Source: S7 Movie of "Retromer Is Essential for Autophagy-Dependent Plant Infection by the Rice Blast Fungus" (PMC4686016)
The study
The authors delete or GFP-tag the retromer cargo-recognition subunits (MoVps35, MoVps26, MoVps29) in Magnaporthe oryzae and test what they do in conidiation, development of the infection structure (appressorium), autophagy and plant infection.

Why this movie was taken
It is part of the description of where the subunits are in living cells; similar movies show MoVps35-GFP and MoVps29-GFP. A germinating conidium of a strain expressing MoVps26-GFP is filmed live; no drug treatment is mentioned. Green is MoVps26-GFP. Red is not explained in the caption; it is most likely FM4-64, the dye used in the paper to mark vacuolar and endosomal membranes. Single merged panel, spinning-disk confocal, 100x objective. The printed clock runs from 0.0 to 14.7 s, with about 50 distinct frames (roughly 0.3 s apart). Scale bar 10 µm. Individual structures are not labelled in the frames.

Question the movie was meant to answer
Where is MoVps26-GFP in the cells, and how does its signal behave over time relative to the red-labelled membranes?

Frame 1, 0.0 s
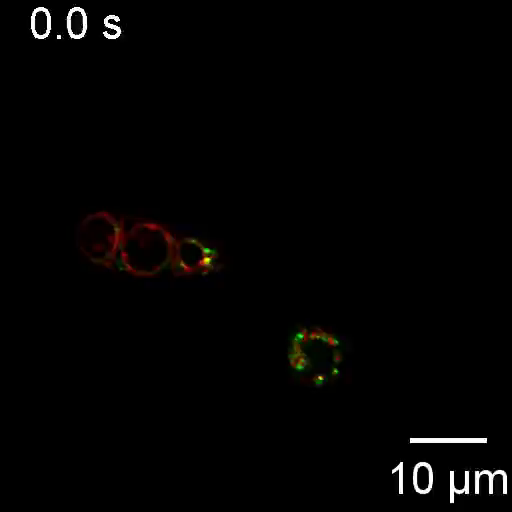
This rice blast conidium has three cells, and the separate rounded cell nearby is probably the young appressorium it is building to enter the leaf, with the germ tube between them unlabelled or out of focus. MoVps26 is one of retromer's three cargo-recognition subunits. In yeast and animals, retromer assembles on endosomes and packs receptors into tubules or vesicles that return to the trans-Golgi, sparing them from degradation in the vacuole. The movie asks which membranes carry MoVps26-GFP and whether it stays there over seconds.

This opening picture is a dim, blurred repeat of the recording's last image, so it shows the layout but not the starting state. Each conidial cell is largely filled by a round compartment, most likely a vacuole, outlined by the membrane dye (probably FM4-64). MoVps26-GFP is unevenly distributed. It is sparse around the two larger vacuoles but lines parts of the smaller one in the terminal cell, where bright puncta cluster on the side toward the tip. One punctum overlaps the dye strongly and others hardly do, which fits endosomes lying against or beside the vacuole, although a single optical section cannot separate contact from close proximity. In the presumed appressorium, MoVps26-GFP puncta and dye-labelled bodies ring a dark centre, possibly a vacuole or another unlabelled storage compartment.

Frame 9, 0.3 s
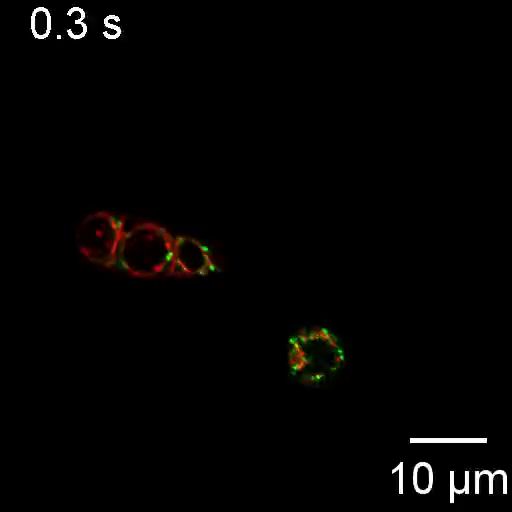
MoVps26-GFP concentrates on small bodies pressed into the narrow cytoplasm beside the vacuoles. This is the first picture that belongs to its time, and because the one before it does not, no movement can be read between the two. A bright punctum sits at the edge of the middle cell's vacuole, beside the septum with the terminal cell. At the tip, two MoVps26-rich puncta lie apart against the terminal vacuole, and at the basal cell's septal corner weaker signal overlaps the dye. In the presumed appressorium, many puncta and dye-labelled bodies ring the dark centre.

The pattern fits late endosomes. In this fungus MoVps35, the partner subunit, forms puncta close to FM4-64-marked vacuoles and is recruited to late endosomes by the Rab GTPase MoYpt7 [PMC7814966]; MoVps26 probably follows it. Weaker MoVps26-GFP also lines the terminal vacuole, suggesting a second, dimmer pool on or against that membrane. Dye-labelled bodies within the outlines of the basal and middle vacuoles carry no clear MoVps26-GFP, so dye-positive membrane alone does not recruit retromer.

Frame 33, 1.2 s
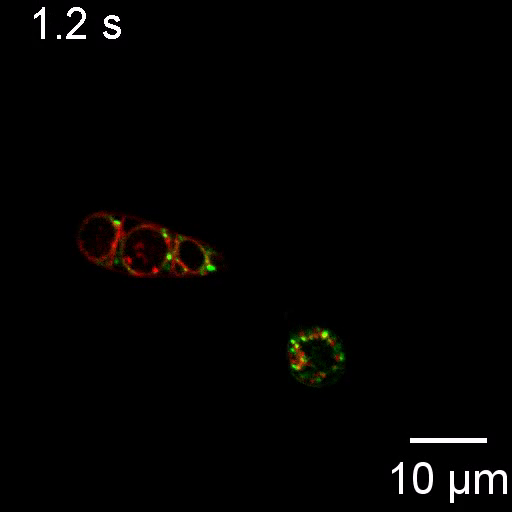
MoVps26-GFP puncta now separate into lingering and brief ones. The punctum between the middle cell's vacuole and the septum stays within about half a micrometre for 0.9 s, lengthening briefly and then rounding up. One at the tip and one at the basal cell's septal corner also stay near their places. Other puncta, such as those beside the septa in the basal and terminal cells, show for only a frame or so, probably crossing the optical section. Many of these bodies are thus held locally, perhaps because the large vacuoles squeeze the cytoplasm into narrow wedges at septa and tip. The brief lengthening could be a retromer tubule, but two neighbouring endosomes would look the same.

Dye-labelled bodies shift within the middle vacuole's outline, again without clear MoVps26-GFP. They may be inside the lumen or on membrane folds. In the presumed appressorium, puncta jostle around an unchanged dark centre.

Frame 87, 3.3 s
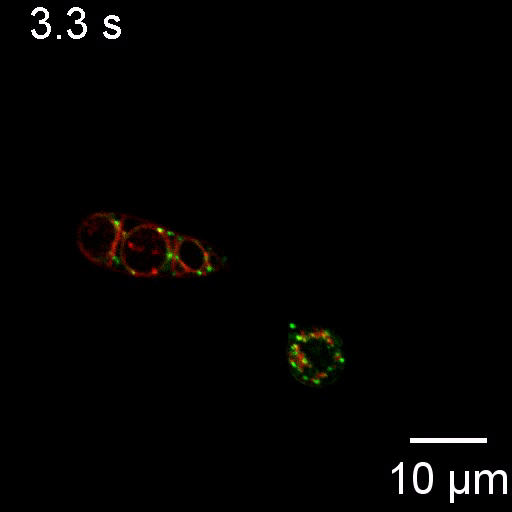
MoVps26-GFP keeps its local anchor sites while a few carriers move around them. The punctum between the middle cell's vacuole and the septum has now persisted for about 3 s, as has the one at the basal cell's septal corner, though both change shape and brightness. At the tip, puncta repeatedly pair and separate beside the vacuole, too closely packed to distinguish fusion or fission from passing.

By 3.3 s, a bright punctum lies just outside the presumed appressorium's rounded outline, on the side facing the conidium, after fainter signal there at 2.4–2.7 s. This is probably an endosome in the germ-tube neck, but its direction of travel is unclear.

Dye-labelled bodies lacking clear MoVps26-GFP appear and shift well inside the basal and middle vacuoles, now favouring material drifting in the lumen, perhaps autophagic bodies. One is an exception: since 0.3 s it has stayed within about half a micrometre against the middle vacuole's rim, so it may be bound there or be a membrane fold. The terminal vacuole shows none, yet carries MoVps26-GFP along its rim. No MoVps26-GFP puncta appear in any lumen, which fits retromer's cytoplasmic position, although the image cannot resolve the two faces of the membrane.

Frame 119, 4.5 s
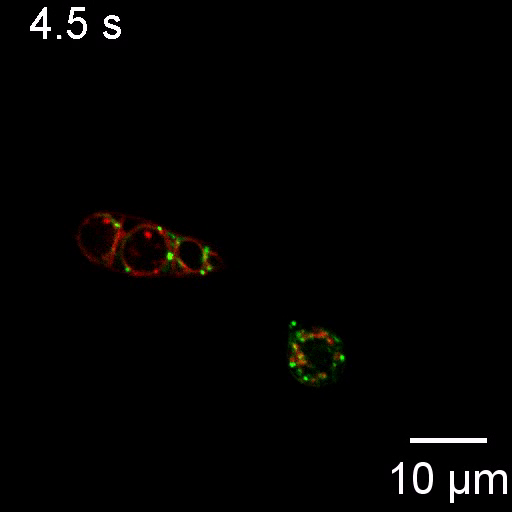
MoVps26-GFP now looks most stable where cytoplasm is narrow. The punctum between the middle vacuole and the septum has lasted more than 4 s and brightened, from more retromer, clustering endosomes or better focus. The neck punctum beside the presumed appressorium has stayed within about half a micrometre since 3.3 s, so it now looks like a parked endosome rather than one in transit.

At the tip, separate puncta give way at 4.5 s to a bright arc on the terminal vacuole's tip-facing rim, a weaker version of which appeared at 3.9 s. Endosomes lining up against the vacuole, a retromer tubule or a vacuolar membrane domain could each produce this; its rapid changes favour shifting endosomes.

Inside the basal and middle vacuoles, dye-labelled bodies without clear MoVps26-GFP change position within 0.3 s. One apparent jump of nearly 3 µm is too fast for motor transport, suggesting loose lumenal bodies tumbling through focus, while retromer stays outside.

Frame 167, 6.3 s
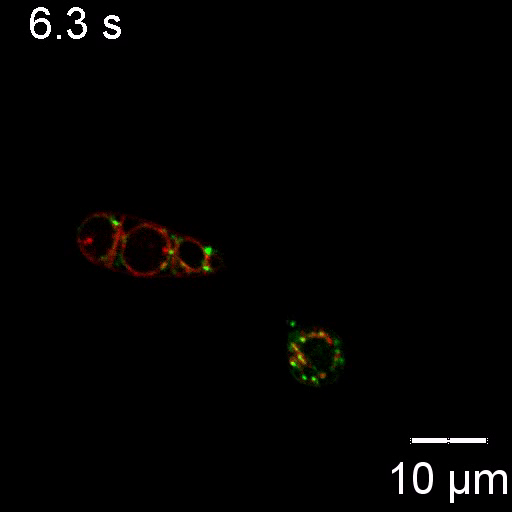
MoVps26-GFP's most persistent site, between the middle vacuole and the septum, proves temporary. The punctum there stays bright for almost 6 s, swelling and lengthening around 5.4 s, then by 6.3 s only a small spot remains, with about a third of the earlier signal. Other puncta stay bright, so bleaching is unlikely. An endosome leaving the optical section is the simplest explanation; rapid retromer release is possible. A dye-labelled body now lies just inside the adjacent vacuole rim, but this gives no evidence of fusion.

At the tip, the arc breaks into shifting puncta and ends as two at opposite corners of the terminal vacuole, favouring clustered endosomes over a stable vacuolar domain. From 5.1 to 6.0 s a small punctum also lies nearer the apex, so carriers are not confined to the vacuole's side. Another punctum comes and goes at the middle cell's opposite septum within about a second.

In the basal vacuole, a dye-labelled body lacking clear MoVps26-GFP drifts about 1.5 µm from 5.4 to 6.3 s, supporting loose lumenal cargo. The basal septal-corner and appressorium-neck puncta remain parked.

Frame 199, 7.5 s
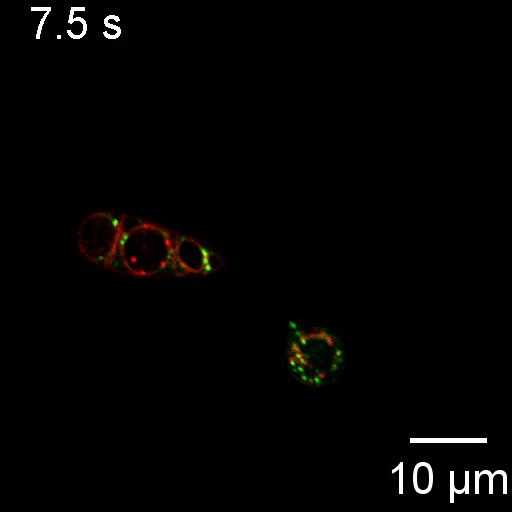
MoVps26-GFP-bearing endosomes regroup on the terminal vacuole. The two tip puncta give way to a bead-like row along the tip-facing rim by 7.5 s, several overlapping the dye strongly. The earlier arc was therefore probably also closely packed endosomes, though vacuolar membrane patches would look similar. Their return to this rim suggests a preferred docking or crowding site.

In the middle cell, a MoVps26-GFP punctum beside the basal septum shifts just over 1 µm along the vacuole from 6.9 to 7.5 s, ending as a close pair. If it is the same body, its roughly 2 µm/s fits motor-driven endosome transport, but the pair could be a division or a second arrival. At the opposite septum, the once-persistent punctum fades to weak signal.

The appressorium-neck punctum stays parked but lengthens, with faint signal between it and the cell at 7.5 s; a tubule or neighbouring carriers are possible. Dye-labelled bodies inside the middle vacuole still lack clear MoVps26-GFP.

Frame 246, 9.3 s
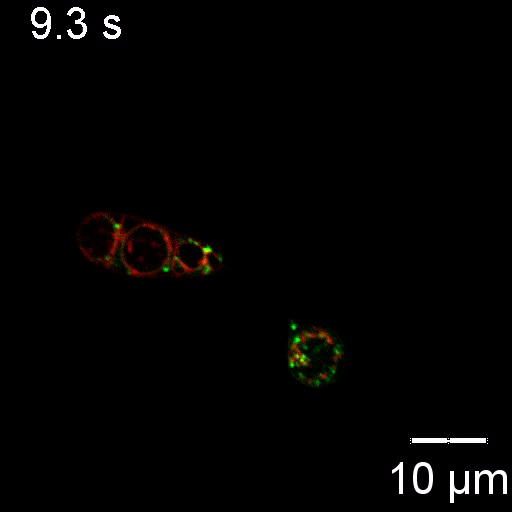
MoVps26-GFP-bearing endosomes keep crowding at the tip, and a probable reason is now clearer: a second, smaller dye-outlined compartment, likely another vacuole, sits beyond the terminal one, leaving a narrow cytoplasmic wedge between them. The bead-like row breaks into two shifting clusters by 8.1 s. At 8.4 s a bright dye-labelled body with little MoVps26-GFP appears in this wedge, at the terminal vacuole's tip-facing corner. It is still there at 9.3 s and seems to dent the vacuole's outline. It could be a docked late endosome low in retromer or a fold of vacuolar membrane; fusion is not visible. By 9.3 s the upper MoVps26-GFP cluster is brighter, with weaker puncta along the vacuole's shoulder and near the apex, so the crowding site lasts longer than any arrangement of endosomes in it.

In the middle cell, the pair beside the basal septum becomes one punctum at 7.8 s and is gone by 8.1 s; merging and leaving focus look alike. At the opposite septum, a bright punctum shows briefly at 7.8 s and another at 9.3 s, so this area is repeatedly reoccupied. Near the appressorium neck, a second distinct punctum favours separate carriers over one tubule. Dye-labelled bodies still tumble inside the larger vacuoles without clear MoVps26-GFP.

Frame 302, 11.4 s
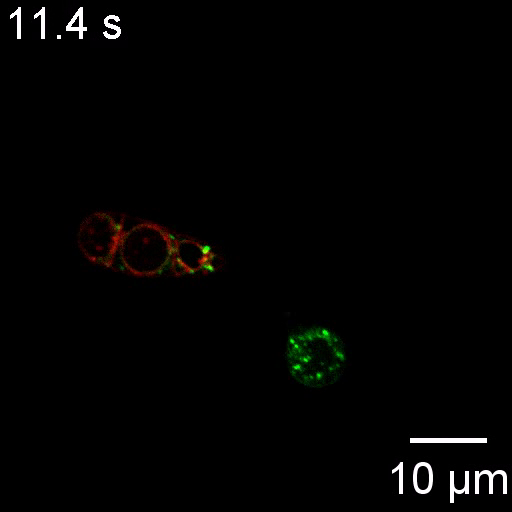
MoVps26-GFP-bearing endosomes keep changing places around the vacuoles. In the middle cell, the punctum beside the terminal-cell septum shifts about 0.8 µm from 9.3 to 9.6 s, from the cytoplasmic corner onto the vacuole rim. It overlaps the dye more by 10.2 s and is gone at 10.5 s. This fits an endosome contacting the vacuole and then leaving focus; fusion with retromer release is possible but not shown. The basal septal-corner punctum stays in place but weakens by about 40%, more than the cell as a whole, so it is probably drifting out of focus or losing retromer. At the tip, the two clusters briefly become a row, then end as two bright clusters at the same flanks, on either side of the persistent dye-rich body, supporting a lasting crowding site with changing occupants.

At 11.4 s the presumed appressorium abruptly loses all visible dye signal and the neck puncta. Its MoVps26-GFP is also nearly half as bright again as at 11.1 s, and its pattern matches 0.3–0.6 s, before the neck was occupied, far better than 11.1 s. This is therefore almost certainly a misplaced early image of that cell without its dye channel. It gives no evidence that retromer separated from dye-labelled membranes or that the parked neck endosome moved.

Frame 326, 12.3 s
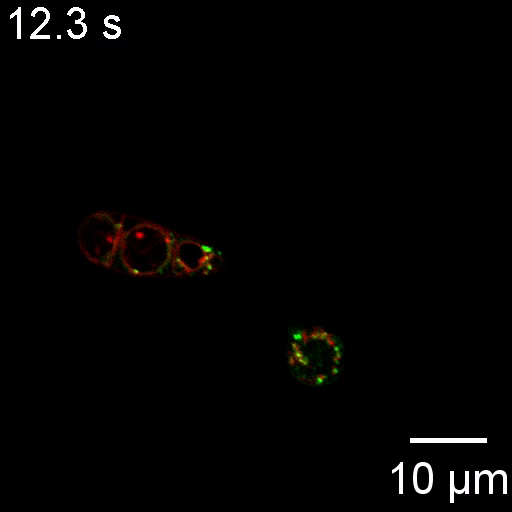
MoVps26-GFP in the presumed appressorium lies among dye-labelled membranes as before. With that cell's own image back at 11.7 s, its puncta, dye and neck punctum closely resemble those at 11.1 s, so no membrane was lost and the neck endosome had stayed parked. That punctum fades by 12.0 s, while a bright one just inside the outline stays in place and becomes two-lobed, either a stretched endosome or two neighbours. Nearby puncta overlap the dye, but others hardly do, so any shared compartment is only partial.

In the middle vacuole, two bright dye-labelled bodies lacking clear MoVps26-GFP appear at 12.0 s. The larger is gone by 12.3 s while the other stays nearly put, fitting lumenal material passing through focus. A dye-overlapping MoVps26-GFP punctum then appears on that vacuole's rim, probably a newly arrived endosome.

At the tip, the two flank clusters persist, though one weakens and breaks up. A small punctum again lies farther toward the apex, as at 5.1 and 9.3 s, so carriers repeatedly reach beyond the crowded wedge. The basal septal-corner punctum remains parked but is now dim.

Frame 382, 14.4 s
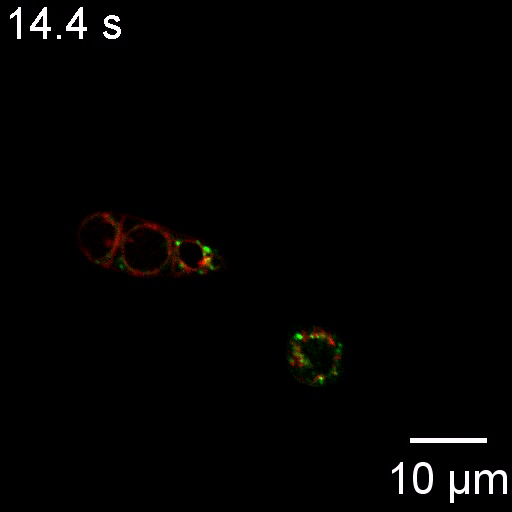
MoVps26-GFP keeps the same crowding sites, but even long-parked endosomes can leave view. The basal cell's septal-corner punctum brightens again at 12.9 s, is still visible at 13.2 s, then is missing at 13.5 s, after about 13 s near one spot. A punctum appears across the septum at 13.5 s, but about 2.5 µm away in the neighbouring cell. Another showed near there at 11.7 s while the corner was still occupied, so it is probably a different endosome. Near the middle vacuole's lower rim, puncta hover within about 1 µm, brighten at 13.2 s and then dim.

At the tip, both flank clusters reshape around the persistent dye-rich body. MoVps26-GFP overlaps dye strongly beside it at 13.5 s, less at 14.1 s, so the contact is changeable. At 14.4 s a new punctum appears on the terminal vacuole's septal side. The bright appressorium punctum stays put, its two lobes becoming one.

Bright dye-labelled bodies appear inside the middle vacuole at 13.8 s and are gone by 14.4 s, still without clear MoVps26-GFP. Together this fits retromer on endosomes clustered against vacuoles, not throughout the vacuolar membrane. A weaker rim pool remains possible, and cargo sorting itself is not visible.

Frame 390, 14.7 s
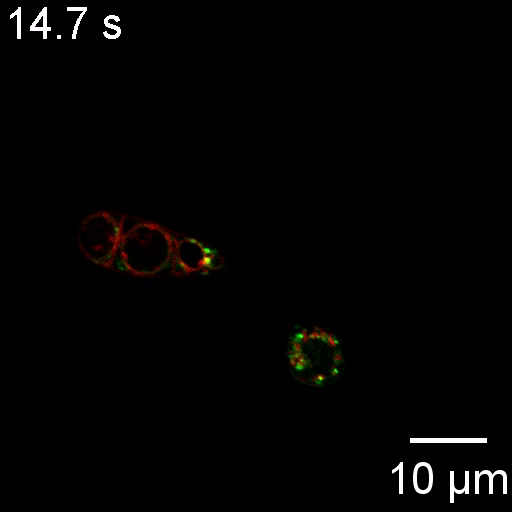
MoVps26-GFP gives its clearest overlap with the dye in the last 0.3 s, slightly above that at 13.5 s in the same place. At the tip, the looser lower flank cluster tightens into one bright, strongly dye-positive punctum against the persistent dye-rich body on the terminal vacuole. This fits an endosome carrying both retromer and endocytosed dye, docked at the vacuole, but endosomes stacked within the optical section would look the same, and fusion is not shown.

The punctum on that vacuole's septal side is gone, while signal strengthens along its shoulder about 2 µm away. A direct move would need nearly 7 µm/s, so these are probably different endosomes. At the basal cell's septal corner, weak MoVps26-GFP returns about half a micrometre from the site vacated at 13.5 s, so that site is reoccupied or its endosome had only left focus. In the presumed appressorium, the bright punctum stays put, and faint neck signal returns.

Dye-labelled bodies again shift inside the basal and middle vacuoles without clear MoVps26-GFP. Over the recording, retromer thus appears mainly on shifting endosomes that repeatedly occupy the same sites beside vacuoles, with partial, transient dye overlap.

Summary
Retromer's MoVps26 subunit appears mainly on small bodies, probably endosomes, crowded into the thin cytoplasm around large vacuoles. In other organisms, retromer on endosomes retrieves receptors before they reach the vacuole; retrieval itself is not visible here.

The 0.0 s picture is a copy of the 14.7 s one, and the presumed appressorium at 11.4 s is almost certainly a misplaced image from the start without its dye, so neither counts as an event. Both labels fade by roughly a quarter to a third, so slow dimming is not evidence of retromer release.

From 0.3 s, one punctum holds between the middle vacuole and the septum for almost 6 s, and another at the basal septal corner until 13.2 s, with weak signal back near there at 14.7 s. A neck punctum beside the presumed appressorium stays parked from about 3 to 11.7 s. At the tip, puncta form an arc (4.5 s), a row (7.5 s), two clusters (11.4 s) and a strongly dye-overlapping spot (14.7 s). A dye-rich body appears among them at 8.4 s and stays to the end.

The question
The movie answers partly. It clearly shows MoVps26-GFP in discrete puncta bordering dye-labelled vacuoles and scattered around the presumed appressorium's dark centre (3.3, 7.5 s). Weaker signal persists along much of the terminal and middle vacuole rims, but is nearly absent from the basal vacuole's outer side, so it may be a dim membrane pool or endosomes in the cytoplasm there. The puncta rearrange within seconds, though several sites are held or reoccupied. Overlap with the dye is partial and changing: strong for some tip puncta at 7.5, 13.5 and 14.7 s, weak for many others. This favours endosomes, some touching vacuoles, over retromer coating the whole vacuolar membrane. It agrees with other work placing MoVps35, the partner subunit, on late endosomes and vacuolar membrane with MoYpt7 [PMC7814966]. The movie cannot prove their identity, because there is no endosome marker, the dye is inferred, and one optical section cannot separate contact from stacking.

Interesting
1. MoVps26-GFP puncta repeatedly crowd in the tip wedge between two probable vacuoles (7.5, 11.4, 14.7 s), from 8.4 s around a dye-rich body low in MoVps26-GFP. This could be a docking site or simply confinement. I am fairly sure of the crowding, unsure of the cause. Rapid 3D imaging with Rab5 and Rab7 markers, with and without microtubule disruption, would test it.

2. Dye-labelled bodies shift inside the basal and middle vacuoles without clear MoVps26-GFP (3.3, 7.5 s), though one stays against the middle vacuole's rim for over 3 s. They could be autophagic bodies or endocytosed membrane. I am fairly confident most are lumenal, but not of their identity. GFP-MoAtg8 imaging, and comparison with an autophagy-deficient strain, would distinguish these.

3. Some puncta stay parked at the basal septal corner and appressorium neck while others move. They could be tethered near septa or waiting for transport between cells. Confidence is low, since the neck is barely visible and particles can leave focus. Longer 3D tracking with septum and microtubule markers, plus photobleaching to measure MoVps26 exchange, would test this.

